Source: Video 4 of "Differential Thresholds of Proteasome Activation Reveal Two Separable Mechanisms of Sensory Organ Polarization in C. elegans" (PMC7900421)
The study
The authors film how the sensory organs of the head and the mouth take shape during embryonic elongation. The amphids are a left-right pair of sensory organs, each with a pore embedded in the epidermis.

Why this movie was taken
To test the physical link between epidermis and amphid pore. Wild-type (N2) embryos, left side views. Green: PAR-6, an apical polarity protein marking sensory organ pores and the lumen of pharynx and intestine. Magenta: VAB-10 actin-binding domain, marking epidermis. Top: embryo without ablation, pore at white arrowhead. Middle and bottom rows: two embryos, each with a still before UV laser ablation on the left (white circle, ablated epidermis close to one pore; the still is gone by the last frame) and the film after ablation on the right. Yellow arrowhead: pore near the ablation; white arrowhead: pore on the unablated side, an internal control. Maximum projections of confocal stacks, every 2 min; clock in h:min, 00:00 to 00:48. Scale bar 5 µm.

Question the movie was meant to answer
Does ablating epidermis next to an amphid pore affect that pore's behaviour, compared with the other side and an unablated embryo?

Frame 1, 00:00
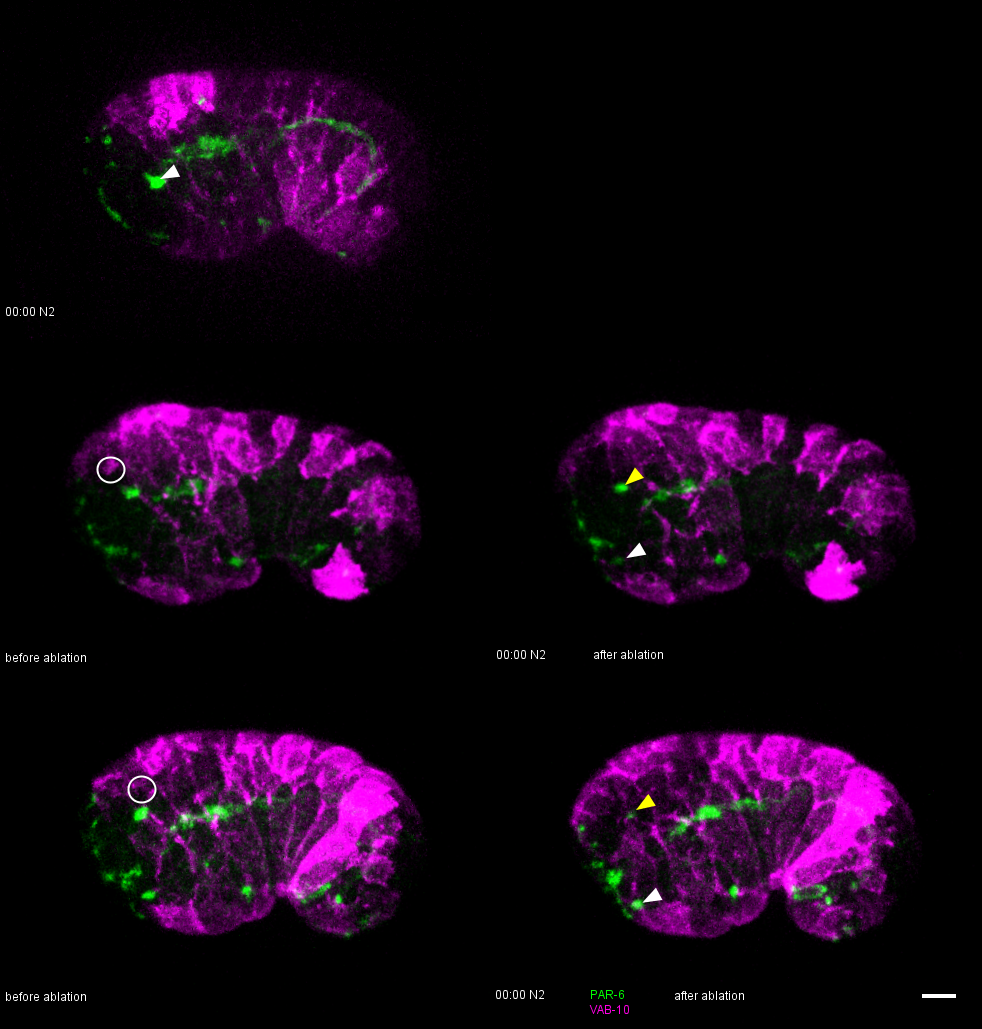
Each amphid is a bundle of sensory dendrites whose tips, wrapped by sheath and socket glia, open through a pore in the epidermis. The tips carry apical PAR-6, so each pore appears as a compact spot, while other PAR-6 marks further sensory endings around the anterior head and the forming pharyngeal and gut lumen. In earlier work, the amphid tips attach to the leading edge of the spreading head epidermis, at the cell hyp5, and are carried to the nose, drawing out dendrites behind them (PMC6400498). If that link pulls the pore, killing the adjacent epidermis should stall it while the opposite pore keeps advancing.

All three embryos are in early elongation, but head coverage differs: VAB-10 signal still leaves much of the anterior head bare in the unablated and middle embryos, and only a small area in the bottom one, whose epidermal spreading is probably further along. In the unablated embryo the pore lies where weakly labelled epidermis gives way to bare head, as expected at a leading edge; the very bright dorsal cells sit behind that edge. The laser targets epidermis dorsal to one pore, and also anterior to it in the middle embryo. After ablation, VAB-10 drops sharply at the middle target but changes little at the bottom one, so the extent of killing there is uncertain. The nearby PAR-6 spot persists in the middle embryo but is much fainter in the bottom one. Bleaching or pore damage could explain that loss, and no movement can be judged yet.

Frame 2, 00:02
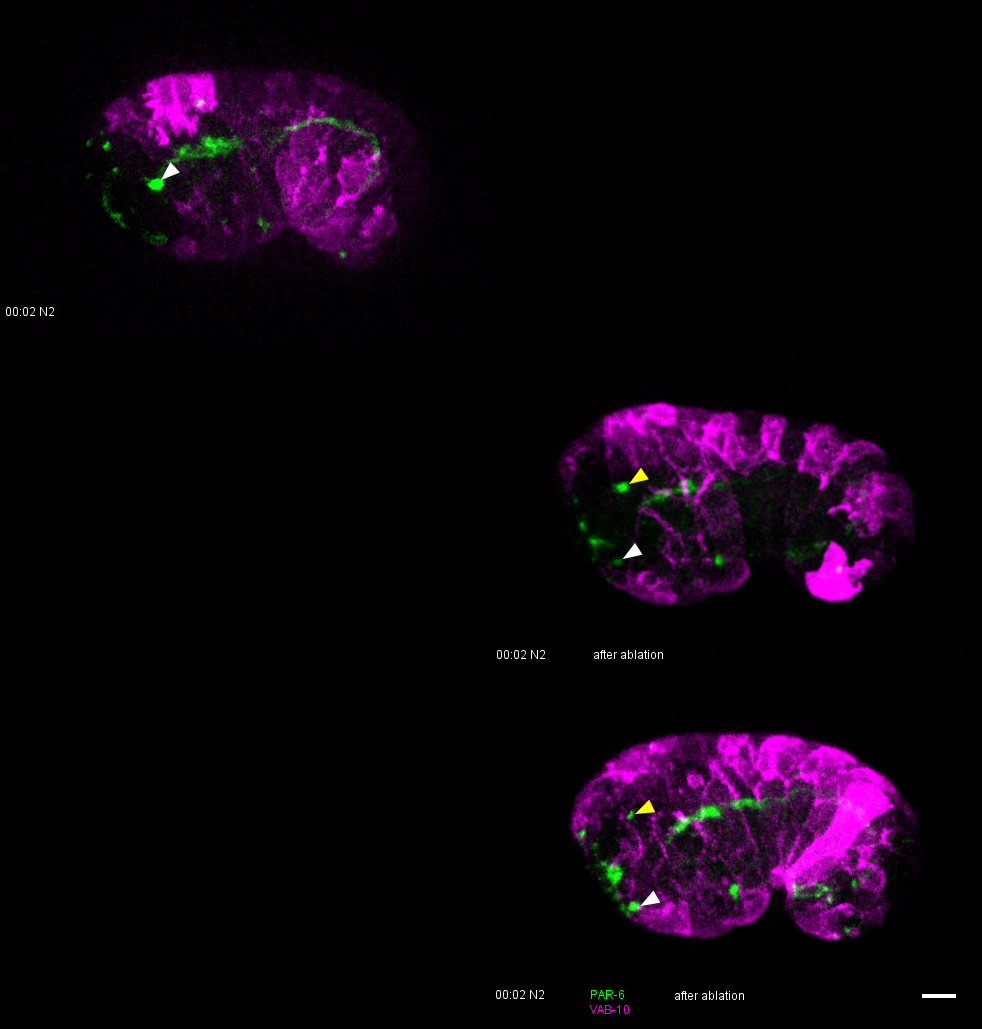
The pores have not visibly advanced in any of the three embryos over these two minutes, which is too little time to separate a stalled pore from a slowly carried one. The pores next to the ablations also hold almost the same place in the head as in the pre-ablation stills, so neither sprang backward after the cut. Either little tension was stored at this stage, or the remaining attachments hold the pore in place. Lack of recoil therefore does not argue against later towing.

In the unablated embryo, the bright dorsal head epidermis now has a more fingered ventral edge, suggesting actin-rich protrusions among or over the more weakly labelled cells beside it. The leading edge proper, the faint VAB-10 boundary at the pore, has barely moved. In the bottom embryo, PAR-6 at the ablation-side pore remains faint, without clear recovery, while a small rounded VAB-10-positive profile appears behind the target, possibly a damaged cell. The middle embryo's pore keeps its PAR-6, making it the easier one to follow.

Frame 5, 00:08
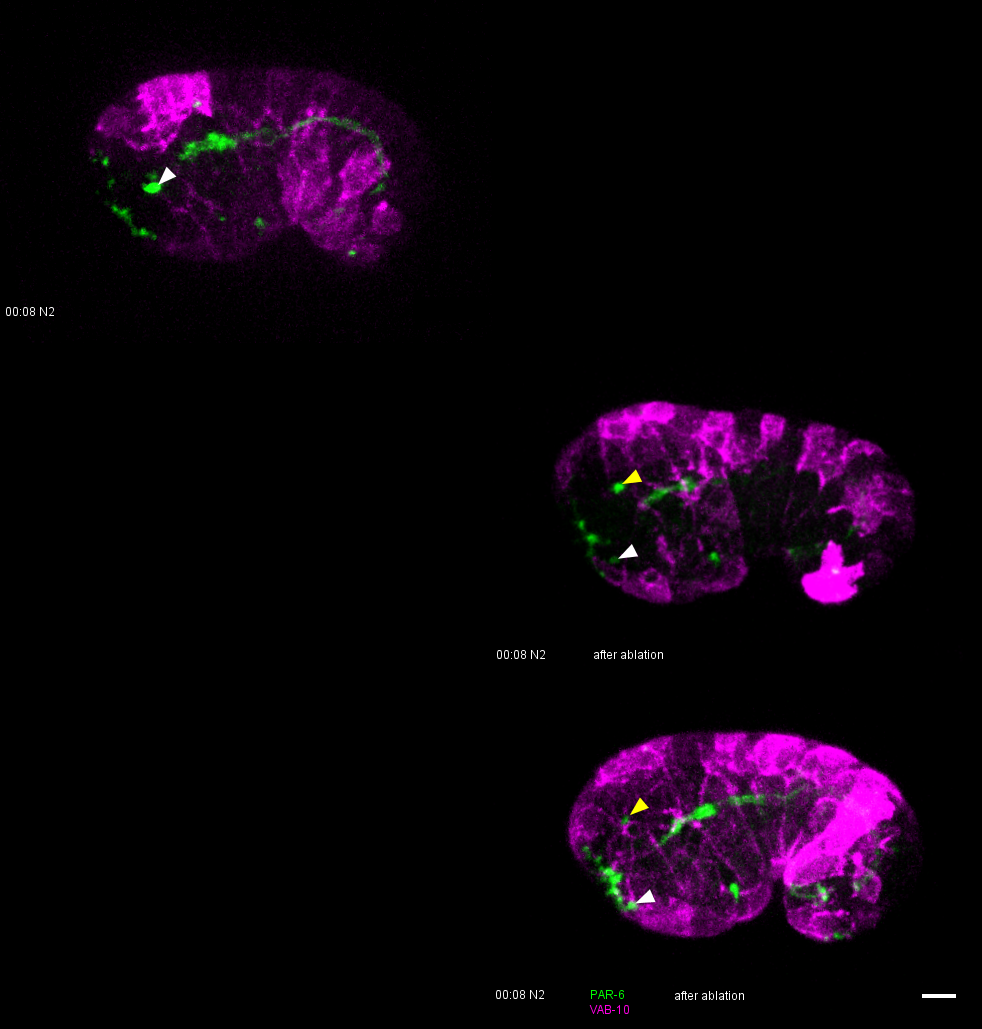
The unablated embryo shows the first hint of coordinated forward movement: the bare area of its anterior head shrinks by roughly a quarter as epidermis spreads, and the amphid pore shifts about half a micrometre toward the nose while staying at the faint VAB-10 boundary. The fingered edge of the bright dorsal cells fills in to a broader front behind it. The pore's step is barely beyond drift, and moving together does not yet prove towing.

The ablated embryos already differ. In the middle one, both pores shift about equally with the whole embryo, so the side next to the wound cannot yet be called stalled. In the bottom one, the faint ablation-side pore moves about 1 µm forward and ventrally while the head outline stays put, so it is still being carried, by surviving attachments or by deformation of the surrounding tissue. The rounded VAB-10 profile behind the target was transient, but a small ring now lies beside this pore, so local injury remains possible.

Elsewhere, anterior PAR-6 foci gather into a tighter row in the top and bottom embryos, probably as sensory endings assemble around the future mouth. This continues despite ablation in the bottom embryo, arguing against general arrest of its head.

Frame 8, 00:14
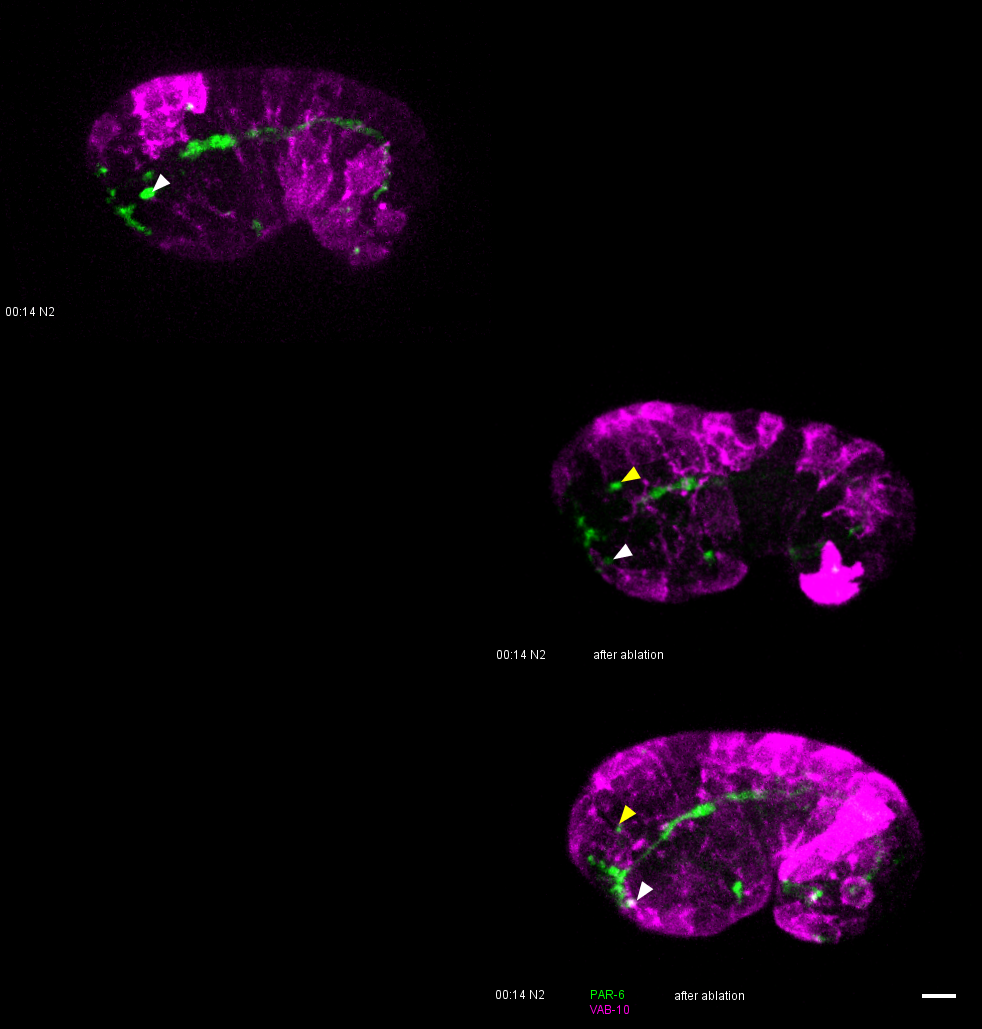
The unablated embryo's epidermis now spreads clearly over the side of the head: the bare anterior area falls to about half its 00:08 extent, and the pore moves just over 1 µm forward and ventrally at its edge, while the pharyngeal PAR-6 behind it stays put. The bright dorsal cells shift the same way further back in the sheet. Their matched movement strengthens the case for towing, without proving it.

In the middle embryo, the wound-side pore shifts no more than the head as a whole, so it is probably not advancing, but its control pore also gains little. In the bottom embryo, the faint wound-side pore travels about 1.7 µm forward and ventrally, at least as far as the unablated pore, so complete arrest is not established; remaining attachments or local tissue collapse could move it. Rounded VAB-10 profiles appear beside this pore and then break into small pieces, reviving the damaged-cell interpretation.

The bottom embryo's pharyngeal PAR-6 also extends as a thin, continuous strand to the anterior foci, probably linking lumen to future mouth. Foregut polarization thus continues despite the wound.

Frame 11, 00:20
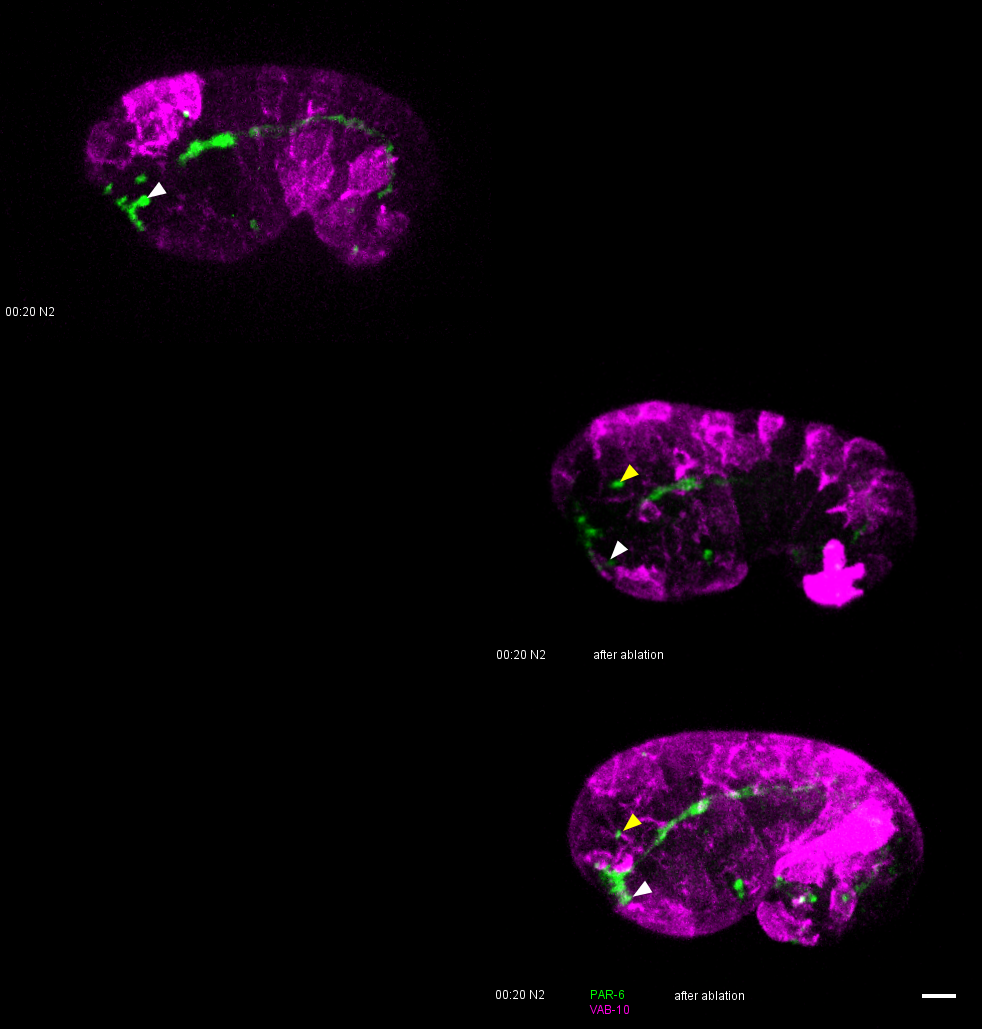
The unablated amphid pore is now reaching the other sensory endings at the nose. It moves another 1 µm or so forward and ventrally until its PAR-6 spot touches the anterior row, while the dorsal head epidermis also advances. The most dorsal anterior foci shift toward the same row, so endings converge on the future mouth together. Towing remains plausible, but convergence of the whole nose could add to the pore's movement.

In the middle embryo, the wound-side pore makes no forward progress in these six minutes and stays apart from the anterior row. Its control pore barely moves either, but already lies near that row, so it has less distance to cover. In the bottom embryo, the control pore merges with the tightening anterior cluster while the faint wound-side pore shifts well under 1 µm, leaving a gap of several micrometres. That left-right difference favours a local requirement for epidermis.

Rounded VAB-10 profiles now appear near the pharynx in the middle embryo and beside the anterior cluster in the bottom one, probably damaged or dying cells.

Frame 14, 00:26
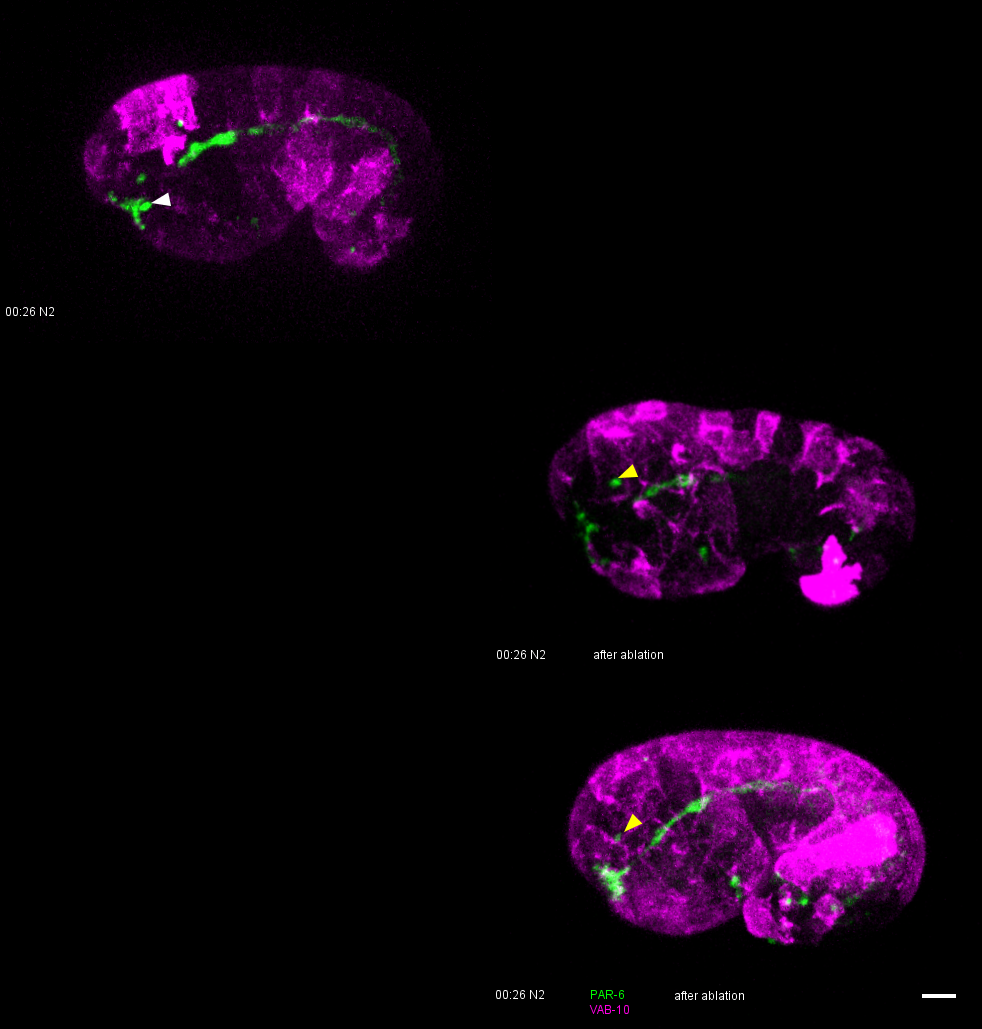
The control pores stay with the assembling mouth region while the wound-side pores stay out. In the bottom embryo, the control pore can no longer be told apart within an anterior PAR-6 cluster that has tightened into one compact patch. The middle embryo's control pore is dim but still distinct, beside the ventral end of its row, so it accompanies the row without having fused into it. Both wound-side pores shift only slightly, half a micrometre or less relative to the head, and the bottom one remains several micrometres from the cluster. Since convergence of the other endings does not bring them along, local epidermis probably supplies the missing pull, although direct laser damage to the pore remains possible.

In the unablated embryo, the pore settles into the row mainly by shifting ventrally, somewhat under 1 µm, as spreading epidermis closes most of what was left of the bare anterior head. In the middle embryo a much larger bare area persists ahead of the stalled pore, so the wound, or a younger stage, has left its epidermis behind.

The rounded VAB-10 profiles by the bottom cluster vanished within minutes, so they were more likely transient blebs than whole dying cells.

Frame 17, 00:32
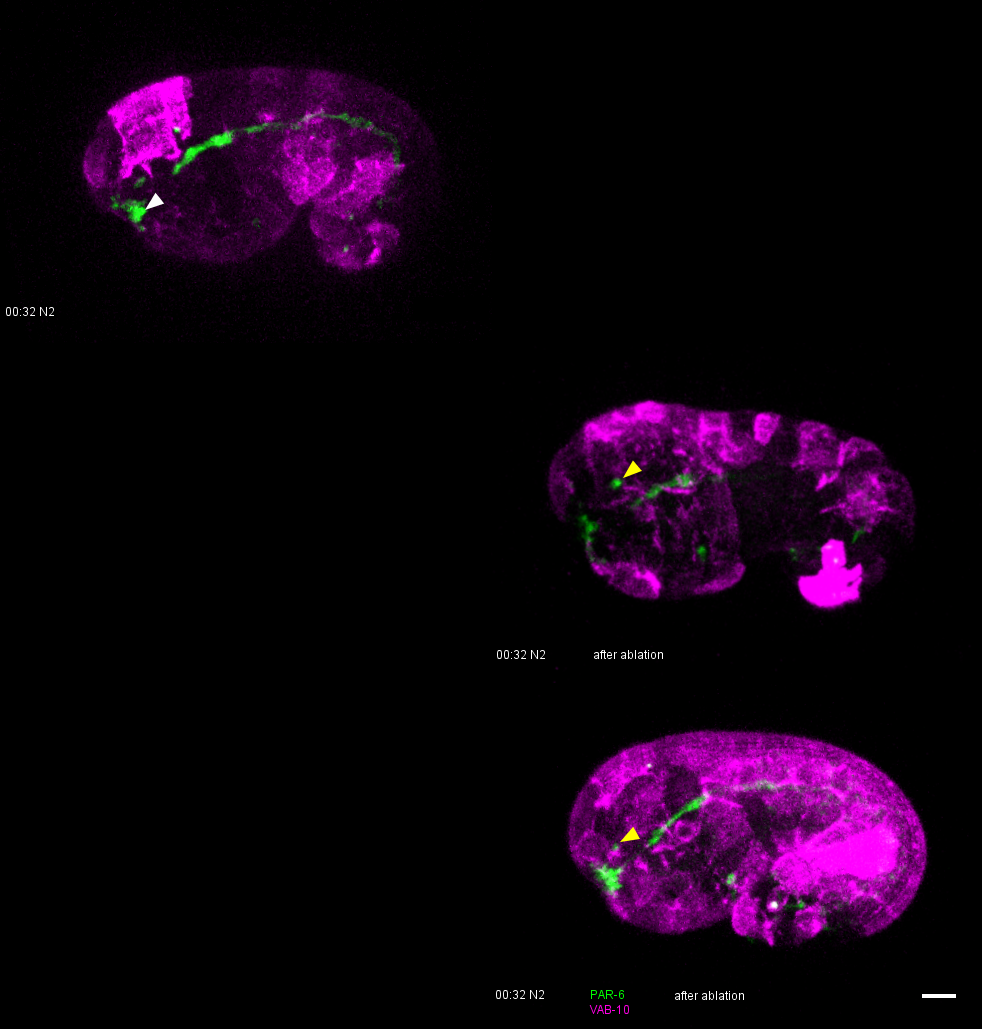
The unablated embryo completes what the wound prevents: its amphid pore joins the other sensory endings as they draw from a branched row into one compact PAR-6 patch, so its spot is no longer distinct. Epidermis now covers nearly all of its anterior head, so pore arrival and closure of the sheet coincide, as expected if the pore rides the leading edge. The bright dorsal cells, which lie behind that edge, extend their ventral border about 2–3 µm toward the patch with finger-like VAB-10 extensions, probably spreading over ground already covered by more weakly labelled epidermis. Their late sweep therefore says little about what pulled the pore.

In the middle embryo, the wound-side pore stays put and keeps its PAR-6 while the anterior row tightens without it, so this tightening does not require its arrival. In the bottom embryo, the faint pore creeps steadily more than 1 µm ventrally, but remains roughly 4 µm from the centre of the cluster. Its transport is impaired rather than abolished, perhaps through surviving attachments. A VAB-10 ring beside the pharynx may outline a rounded or damaged cell.

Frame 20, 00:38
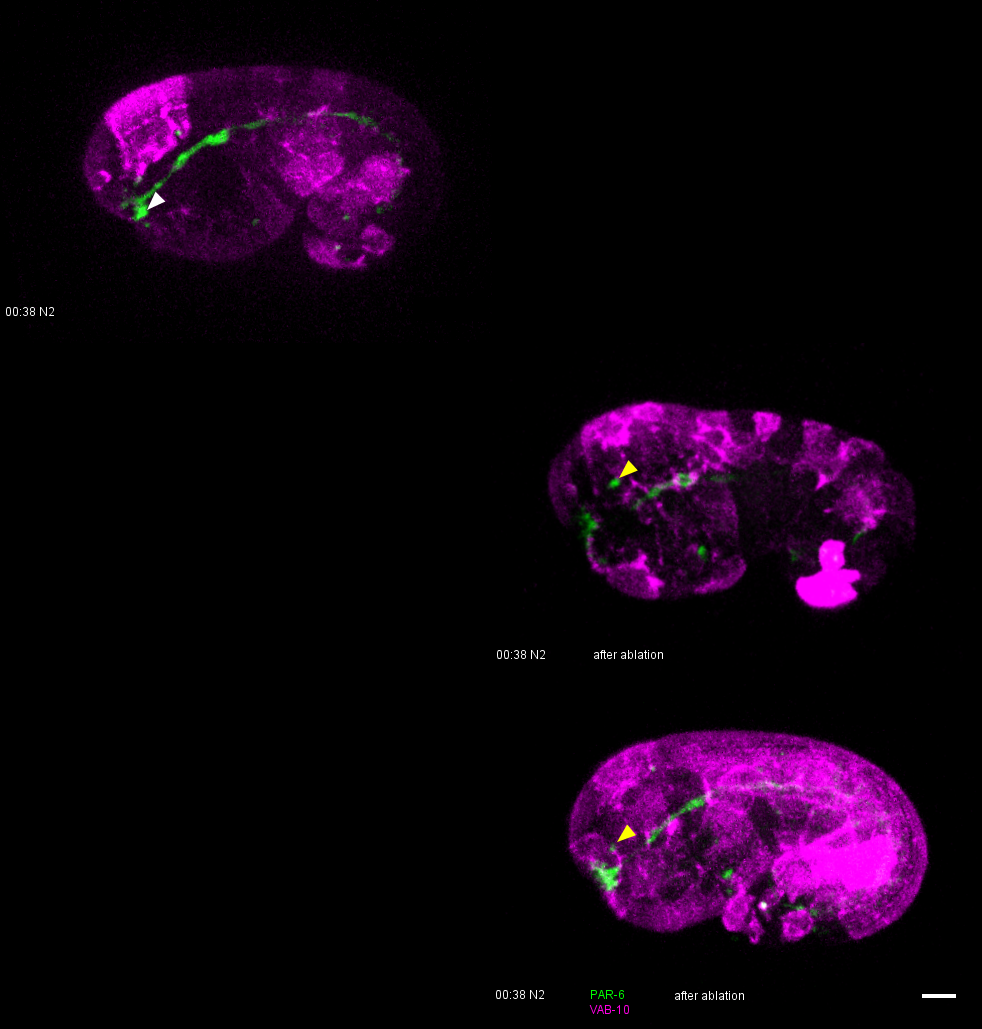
The unablated embryo is now connecting its foregut to the mouth: pharyngeal PAR-6, which ended short of the anterior patch at 00:32, lengthens into a continuous strand that reaches it by 00:36. Arcade cells, which link pharynx to epidermis in other work, are probably polarizing along this path, although projection cannot prove that an open lumen has formed. The bright dorsal cells advance little, and the pore is already in place.

The bottom embryo made this link much earlier: a thin, faint PAR-6 strand has run from pharynx to anterior cluster since 00:14 and is still traceable here. The middle embryo keeps a clear gap of several micrometres. Because the bottom head was also covered by epidermis first and the middle one last, these differences probably reflect staging as much as the wounds. They show that the foregut can reach the mouth while one amphid pore is left behind.

Neither wound-side pore gains much ground. The middle one stays several micrometres from its row, and the bottom one has almost stopped its slow ventral creep, leaving its gap nearly unchanged. A small VAB-10 ring now appears at the unablated nose too, so such rounded profiles are not specific to laser damage.

